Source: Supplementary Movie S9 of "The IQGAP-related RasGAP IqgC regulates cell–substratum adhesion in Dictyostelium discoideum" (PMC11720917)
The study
The authors work with the amoeba Dictyostelium discoideum and ask whether IqgC, an IQGAP-related protein with RasGAP activity, has a role in how cells attach to the surface beneath them. They compare wild-type and mutant cells expressing fluorescently tagged proteins.

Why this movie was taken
To record paxillin B, an adaptor protein used as a marker of adhesion complexes, at the ventral (substratum-facing) membrane of a randomly migrating iqgC-null cell (wild-type if this is S8). Single panel, one colour: yellow is YFP-PaxB. TIRF microscopy on a glass-bottom dish, penetration depth set to 100 nm, so mainly signal close to the glass is seen. Images are 1 s apart; the printed clock (min:s) runs from 00:00 to 04:05. Scale bar 10 µm.

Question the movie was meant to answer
Where is YFP-PaxB found at the ventral surface as the cell moves, and how does its distribution change over time?

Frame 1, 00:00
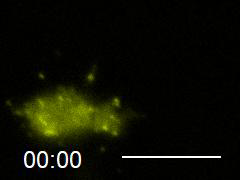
A Dictyostelium amoeba crawls by pushing out actin-driven protrusions, gripping the substratum for a short time and then pulling its rear free. It has no canonical integrins, but other work shows integrin-like Sib proteins that bind talin and so reach actin, with paxillin B joining talin A both in ventral foci and at filopodium tips (PMC9197732). Such foci usually stay fixed to the glass while the cell moves over them, and last on the order of 1–2 min (PMC12871552). IqgC, a RasGAP, joins these foci, and cells without it attach more weakly and have shorter-lived foci (PMC12871552). The movie therefore asks where YFP-PaxB gathers and how long it stays. Whether this cell is iqgC-null or wild-type is unsettled; the order of the paper's movies leans toward wild-type.

At the start, the cell holds a contact area about 11 µm long, with a broad main part joined by a slight waist to a smaller lobe. PaxB is spread diffusely through it, probably as a cytosolic pool close to the glass, and is concentrated in discrete puncta. Several puncta sit at the edge of the small lobe, and a brighter cluster lies along the opposite margin, which fits adhesion complexes at the cell's periphery. A few isolated spots lie beyond the main footprint, one with a faint thin tail; these are probably contacts of filopodia or remnants of retracted membrane. One frame cannot show which end leads or which puncta are stable.

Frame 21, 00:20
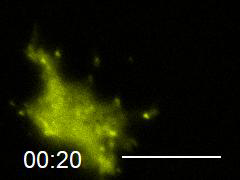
The cell attaches two new protrusions on opposite sides of its body, so it has no single front yet. On each side PaxB signal appears first as separate patches several micrometres beyond the footprint, by about 00:07 to 00:10, and the gap to the body fills only by 00:17 to 00:20. The pseudopods probably reached out above the glass, touched down near their tips, and then settled along their length.

Several puncta hold their place on the glass while the contact area changes around them, including those at the small lobe's edge and the cluster along the opposite margin, as expected for substrate-anchored complexes. Turnover differs among them: an outlying contact beyond the small lobe goes from barely visible to very bright within about 7 s and persists, while the one with the thin tail fades as PaxB appears farther out along it. These outlying spots now look more like exploratory contacts, probably filopodial, than retraction remnants.

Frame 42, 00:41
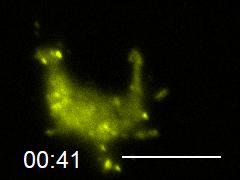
The cell begins to polarise, spreading toward its small-lobe side while pulling back the opposite margin. That margin gives way mostly between 00:30 and 00:34: its outlying contacts disappear, and the cluster shrinks to one punctum, still in place on a thin tether. This probably reflects actomyosin contraction peeling the membrane off its adhesions.

On the advancing side, the bright outlying contact keeps its position for the whole interval and is joined by the footprint around 00:34, so an exploratory contact can become an anchor under the body. A punctum beside the long pseudopod is likewise enclosed by its widening end and brightens. From 00:30 a slender new protrusion settles onto the glass, reaching over 4 µm by 00:41, its tip near an earlier faint spot.

The other pseudopod loses its diffuse PaxB after 00:34, yet its puncta remain bright. They probably still hold thin membrane down as the rest lifts out of TIRF range; one cannot tell whether these adhesions delay release.

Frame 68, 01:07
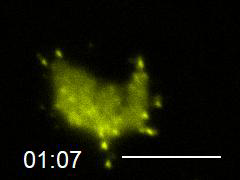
The cell now draws its body in at the edges while reshaping its grip, and it lets its outlying contacts go one by one. The long pseudopod withdraws its end between about 00:58 and 01:07, stranding its two PaxB puncta just beyond the footprint. Both keep their positions on the glass but dim, as expected if the complexes stay anchored and lose PaxB as the membrane retreats. The tethered punctum on the retracting margin fades similarly, mostly after 00:56, and is gone by about 01:07.

Disassembly is local: on the earlier, thinned pseudopod the punctum nearer the body brightens until about 00:55 and then holds its level. Meanwhile the companion at the far end disappears between 00:57 and 01:03, and the distal punctum loses about half its PaxB between 00:54 and 01:07. Neighbouring adhesions on one process therefore behave differently over the same seconds, which argues against bleaching alone.

The slender protrusion widens, probably settling onto the glass, and a bright punctum appears at its tip by 01:03. The footprint also fills in beside the long pseudopod's base. With contacts on several sides, the polarisation noted earlier remains weak.

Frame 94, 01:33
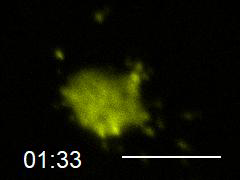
The cell pulls its footprint into a compact, rounded patch, and its contact area falls from about 61 to 45 µm²: the long pseudopod's remnant and the slender protrusion shrink while the notch between them fills. Actomyosin tension is a likely cause. On the thinned pseudopod, PaxB leaves from the outside in. The distal punctum is nearly gone by 01:11 and the one nearer the body dims by 01:20. A punctum at the margin behind them holds its place; it dims until about 01:16 and then recovers by 01:24, perhaps as load shifts onto it. The slender protrusion's tip punctum also fades as PaxB gathers closer to the body.

The two stranded puncta meet different fates. One disappears by 01:31. The other dims to about 01:12, then recovers by around 01:24 without moving, though the body now lies about 2 µm away, so probably a thin membrane strand outside TIRF range still supplies it with PaxB. The older anchor at the body's edge, the former outlying contact, also stays in place but dims steadily.

From 01:13 to 01:24, faint PaxB patches appear several micrometres out on two sides. Earlier pseudopods began this way, so these may be new touchdowns, though none yet joins the body.

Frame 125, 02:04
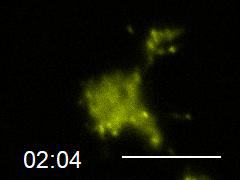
The cell now polarises more clearly, putting out two protrusions on one side while its opposite margin withdraws by about 2 µm. The first begins around 01:38 as a PaxB patch some 3 µm beyond a projecting corner of the body. It lengthens toward the body by 01:48, then broadens outward, leaving only a faint, incomplete connection at 02:04; touchdown before attachment along its length again fits best. A separate punctum beside it becomes visible around 01:43, stays in place and brightens.

The second starts as a faint process by 01:47, passing a PaxB punctum that keeps its position at the body's edge; it lands a patch farther out by 01:54 and has joined it by 01:56. That punctum sits on the anchor site first seen as an outlying contact before 00:10. It may give the pseudopod traction, but its sudden brightening between 01:39 and 01:40 comes with the return of focus and need not mean assembly.

On the withdrawing side, the stranded punctum fades by 01:54, so any membrane link to it was temporary. Two puncta at another margin persist but dim, showing that retraction does not dismantle all adhesions together.

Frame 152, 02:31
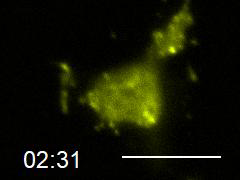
The cell now chooses between its two protrusions, keeping one and withdrawing the other. The kept pseudopod contracts to a compact patch by 02:08, then from 02:13 lands PaxB farther out and fills in to about 6 µm long. One punctum at its base stays fixed to the glass and brightens, probably as an anchor, while the body spreads about 2 µm on that side, leaving a hazy bridge between them.

The other pseudopod narrows and lengthens until 02:18, shortens, and then leaves the contact zone abruptly, its far end going from sharp to gone between 02:26 and 02:28. A diffuse haze stays where it lay, so it was probably lifted off the glass before being fully drawn in. As it withdraws, the punctum at its base brightens and gains an outward extension. This is local, so PaxB probably accumulates there, perhaps under retraction tension, and adhesion at the base does not guarantee a lasting protrusion.

On the trailing side, two puncta hold position but dim as the margin leaves them behind. Yet a separate 5 µm strip of PaxB appears beyond that side between 02:22 and 02:31, probably a new pseudopod's edge touching down, so polarity is still unsettled.

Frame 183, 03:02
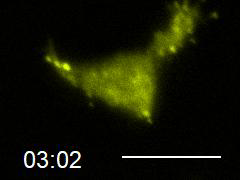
The cell turns the separate strip into a second anchored pseudopod and becomes stretched between two protrusions, which confirms that the strip was a touchdown. Its contact area peaks at about 73 µm² near 02:48 before shrinking to about 60. Only one half of the strip succeeds: by 02:41 to 02:46 that half joins the body and spreads outward, while the other dwindles to a spot and is lost by about 02:57. A PaxB punctum in the successful half stays fixed to the glass and brightens. The pseudopod then narrows, and by 03:02 two smaller puncta line up beyond it, probably adhesions along a tensed process.

The body pulls its margin between the new pseudopod and the opposite corner inward by about 1.5 µm, and the puncta left outside mostly fade. That corner sharpens: its outer PaxB thins to a tapered tail while a punctum just behind it remains bright, so it probably still resists contraction. The haze beside it, left by the lifted pseudopod, is gone by about 02:50.

The kept pseudopod grows until its tip leaves the field by about 02:40; its base punctum stays in place, though dimmer. Nearby, an outlying contact on a thin strand brightens until 02:46, then vanishes by 02:52, suggesting abrupt release.

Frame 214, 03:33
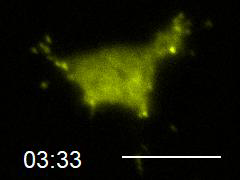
The cell keeps its grip on several sides and shifts contact from its protrusions to its body rather than moving off: the main footprint widens by about a fifth after 03:10, while total contact stays near 60 µm². The kept pseudopod loses contact from its far end, narrowing and leaving separate PaxB puncta there. Its base punctum brightens again without moving, and by 03:33 the gap to the body has filled, so the anchor is probably being drawn into the main contact area. On the opposite pseudopod, the inner puncta dim while small new ones appear beyond a forked tip, a shift of adhesion outward.

A faint punctum left outside the retracting margin survived and is now reused: from about 03:18 to 03:28 a small lobe spreads around it. The lobe then pulls back, but membrane stays pinned there, with a brighter punctum at a sharp corner, consistent with local resistance to contraction. The neighbouring corner first sharpens into a PaxB streak, then loses its outer part by 03:33.

Beyond that corner, contacts appear from about 03:10, at first about 3 µm away and later about 5 µm, probably exploratory touchdowns. None has become a pseudopod yet.

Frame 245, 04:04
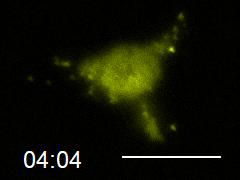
The cell shifts its grip again, pulling in its edges until its contact area has fallen from about 61 to 45 µm², and then landing a new pseudopod at the neighbouring corner. PaxB at that corner is bright until about 03:45, then dims to a low point at 03:54 as the body margin rounds up behind it. Between 03:54 and 03:59 a process settles across the same site, and by 04:04 it reaches about 4 µm from the body, with only a hazy bridge at its base. A punctum near its base stays within the old adhesion site and partly regains brightness, so the corner was probably an anchor reused for extension. The process runs alongside a long-lived outlying contact, its tip within about 2 µm, whereas the farther ones vanished by 03:48.

The forked pseudopod loses its outer puncta by 03:48, and its inner ones are left outside the shrinking body. The kept pseudopod thins to a row of puncta. Its base punctum holds position but again lies at the edge, so the earlier idea that it was being drawn into the main contact area has not held.

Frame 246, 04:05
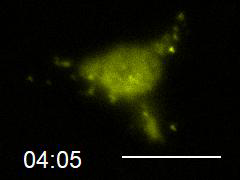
The cell makes no clear change in this last second, as expected when earlier pseudopods took several seconds to land and fill in. The new pseudopod keeps its length and its hazy bridge to the body, and its tip has not joined the outlying contact. The PaxB puncta along the kept pseudopod, on the forked one and at the pinned margin stay in place; small differences in their brightness are within frame-to-frame flicker.

The movie therefore ends with the cell still held on several sides, having repeatedly reshaped its footprint without settling on one lasting front. Throughout, PaxB formed a diffuse ventral pool plus puncta, mostly at the cell's margins and on its protrusions. Many puncta stayed fixed to the glass while membrane advanced or withdrew around them, and they brightened, dimmed or vanished independently, so adhesion turnover is probably controlled locally. Whether losing IqgC alters this cannot be judged from one cell whose genotype is uncertain.

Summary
A *Dictyostelium* amoeba crawls by extending actin-driven protrusions, gripping the glass briefly and pulling its rear free; other work places PaxB with talin in these grips, linked to Sib proteins (PMC9197732). Here the cell landed protrusions on opposite sides by 00:20 and released one margin at 00:30–00:34. It shed outlying contacts by 01:07 and rounded up by 01:33, probably through actomyosin contraction. From 01:38 it landed two pseudopods, kept one and lifted the other off at 02:26–02:28. A new pseudopod on the opposite side had joined the body by 02:46, leaving the cell stretched between two grips at 03:02. Its body widened by 03:33 at the expense of its protrusions; it then drew in its edges and landed another process at an old adhesion site at 03:54–04:04. Contact area rose from about 37 to 73 µm² and fell back to 45. Its main footprint moved only about 7 µm overall, probably because competing protrusions kept polarity unsettled. PaxB puncta mostly stayed fixed to the glass while membrane advanced or withdrew around them.

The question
YFP-PaxB forms a diffuse ventral pool, probably cytosolic, plus bright puncta, mostly at the cell's margins, along pseudopods and in outlying contacts (00:00, 01:07, 03:33). As the cell moves, the diffuse signal follows the changing footprint, while puncta hold position and brighten, dim or vanish independently. The kept pseudopod's punctum shows this at 02:04, 03:33 and 04:05; stranded puncta show fading around 01:07–01:33. The movie answers clearly where PaxB is, but only partly how it changes: TIRF cannot always separate disassembly from membrane lifting, and focus lapses at 01:38–01:39 and 03:47 affect brightness. Any effect of losing IqgC cannot be judged from one cell of uncertain genotype, which may be wild-type.

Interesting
Pseudopods often contact the glass away from the body before the gap fills (00:07–00:20, 01:38–02:04, 02:22–02:46). They may arch over the surface and adhere distally first. The sequence is clear, the arching probable; simultaneous TIRF and confocal imaging of a membrane marker would test it.

Some adhesion sites outlast several protrusions and the 1–2 min reported for ventral foci (PMC12871552). The kept pseudopod's punctum stays in place from about 01:43 to 04:05. The corner site first lights up as an outlying contact by 00:07 and keeps a PaxB peak to 04:05, weakest around 01:28–01:39. Old sites may guide new extensions. I am confident of the positions, less sure that the corner holds one continuous complex rather than successive ones; tracking many cells against randomised sites, with talin co-imaged, would test this.

Puncta can brighten as membrane withdraws (one stranded punctum around 01:24, a pseudopod's base by 02:31). Tension may recruit PaxB, but this is tentative because focus or membrane height could contribute. Myosin II inhibition, traction-force imaging and FRAP, with a membrane reference, would test it.

